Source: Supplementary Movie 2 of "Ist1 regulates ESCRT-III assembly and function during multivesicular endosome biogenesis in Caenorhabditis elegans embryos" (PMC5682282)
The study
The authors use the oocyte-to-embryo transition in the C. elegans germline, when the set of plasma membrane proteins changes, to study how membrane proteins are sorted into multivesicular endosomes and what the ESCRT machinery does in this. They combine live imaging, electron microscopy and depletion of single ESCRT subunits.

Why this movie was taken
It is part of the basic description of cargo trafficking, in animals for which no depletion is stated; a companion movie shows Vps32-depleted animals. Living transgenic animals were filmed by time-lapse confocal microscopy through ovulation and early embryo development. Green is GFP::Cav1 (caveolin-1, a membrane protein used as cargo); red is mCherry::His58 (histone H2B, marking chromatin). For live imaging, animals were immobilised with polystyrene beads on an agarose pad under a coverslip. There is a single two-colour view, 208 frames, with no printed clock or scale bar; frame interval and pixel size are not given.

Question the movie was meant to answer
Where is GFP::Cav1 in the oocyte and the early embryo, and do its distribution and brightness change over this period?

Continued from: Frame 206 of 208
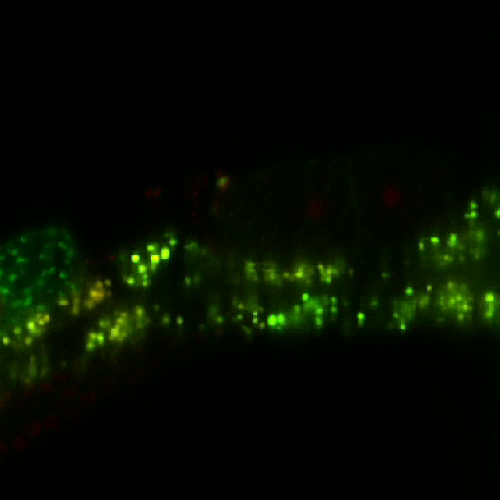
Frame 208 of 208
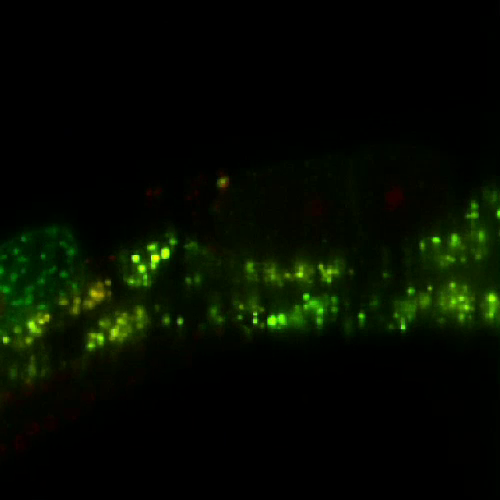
The embryo stays at the end of its first division, with two daughter nuclei re-forming and almost no Cav1 left. The posterior nucleus keeps its rounded mCherry::His58 signal and perhaps spreads slightly, which would fit continued decondensation. The anterior one is fainter, but over so few frames a small focal difference explains this as well as biology does. The thin Cav1 line between them holds its position and strength, as a stable membrane between AB and P1 would; abscission itself is not resolved.

Apart from that line, no Cav1 bodies return to the embryo's membrane or cytoplasm, while the next oocyte keeps its bright, scattered bodies. Stable loss in one cell beside stable storage in its neighbour argues that clearance is developmentally timed: stored Cav1 was probably exocytosed around anaphase I, re-internalised during meiosis and largely degraded before the first division. GFP loss alone cannot show ESCRT-dependent sorting into intralumenal vesicles; testing that needs the Vps32-depleted comparison and electron microscopy.

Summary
The oocyte stores Cav1, exposes it on cue after ovulation, then removes it. Times are frame numbers, as no interval is given. In prophase (frames 1–11), Cav1 fills discrete bodies and marks the plasma membrane. During maturation (36–49), the nucleus migrates, the envelope breaks down, and Cav1 splits between the cortex and a ring around the chromosomes. Ovulation (50–58) and passage toward the uterus (about 72–86) leave the cortical store discrete. As chromosomes separate in anaphase I (by 99), Cav1 becomes a nearly continuous rim. This rim then breaks up as puncta appear beneath it (by 125), consistent with exocytosis followed by endocytosis; a probable anaphase II falls at 120–121. Puncta coarsen, and from about 126 they stream anteriorly along both sides, emptying the posterior half by about 142. While pronuclei form and approach (135–155), the puncta become finer and dimmer, probably through lysosomal degradation. Pronuclei meet by 163, metaphase is reached by 185, a cleavage membrane crosses the embryo at 196 and daughter nuclei re-form by 206, with almost no Cav1 left.

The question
The movie answers this clearly for overall location and timing, and partly for mechanism. Cav1 is in oocyte bodies and on the plasma membrane (frame 1), in cortical and perichromosomal stores (58), on the surface around anaphase I (99 to before 125), in puncta (125–134), then in dimming anterior puncta (155). Between 135 and 206 the anterior signal falls by roughly four-fifths, while the next oocyte's signal does not change, so bleaching or focus alone cannot explain the loss. Focal shifts make the exact course uncertain, especially at 67–86 and after 155. Fusion, lysosomal delivery and ESCRT sorting are not shown directly, and acid quenching of GFP could contribute to the dimming. In the companion Vps32-depleted movie, the surface rim also forms and gives way to puncta, but older embryos keep large bright bodies, so the later loss seen here does appear to need ESCRT. The reporter may exaggerate storage: endogenous CAV-1::GFP shows no obvious enrichment in oocyte vesicles (PMC7520124).

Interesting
1. Cav1 bodies form a shell around the chromosomes as the envelope breaks down (49–58). Microtubules may gather them, or some Cav1 may sit in the fenestrated ER that surrounds the meiotic spindle and keeps organelles out until metaphase I (PMC12495482). The shell is clear; its cause is not. Test with tubulin, ER and cortical-granule markers, and by depleting tubulin or dynein.

2. Cav1 bodies are carried anteriorly as the zygote polarises (about 126–145), starting before the paternal pronucleus is visible in this plane. Single bodies can be followed, at about 2% of embryo length per frame at the clearest, so endosomes are moved before division and not only lost posteriorly. Confidence in the movement is high; that actomyosin flow drives it is likely but unlabelled. Track puncta in z-stacks with a myosin marker, then block flow by depleting NMY-2.

3. The polar body still shines in both channels after the embryo has cleared Cav1 (163–208). Bleed-through is unlikely, because pronuclei and the metaphase plate give no Cav1-channel signal, and a polar body carried a ring of Cav1 membrane when it formed (126–129). Cav1 sealed inside may lack a working endolysosomal route. Confidence is moderate, since autofluorescence could look the same. Image single-label and unlabelled animals, and add lysosomal markers; in other work the second polar body is later engulfed and digested by blastomeres (PMC11581207).

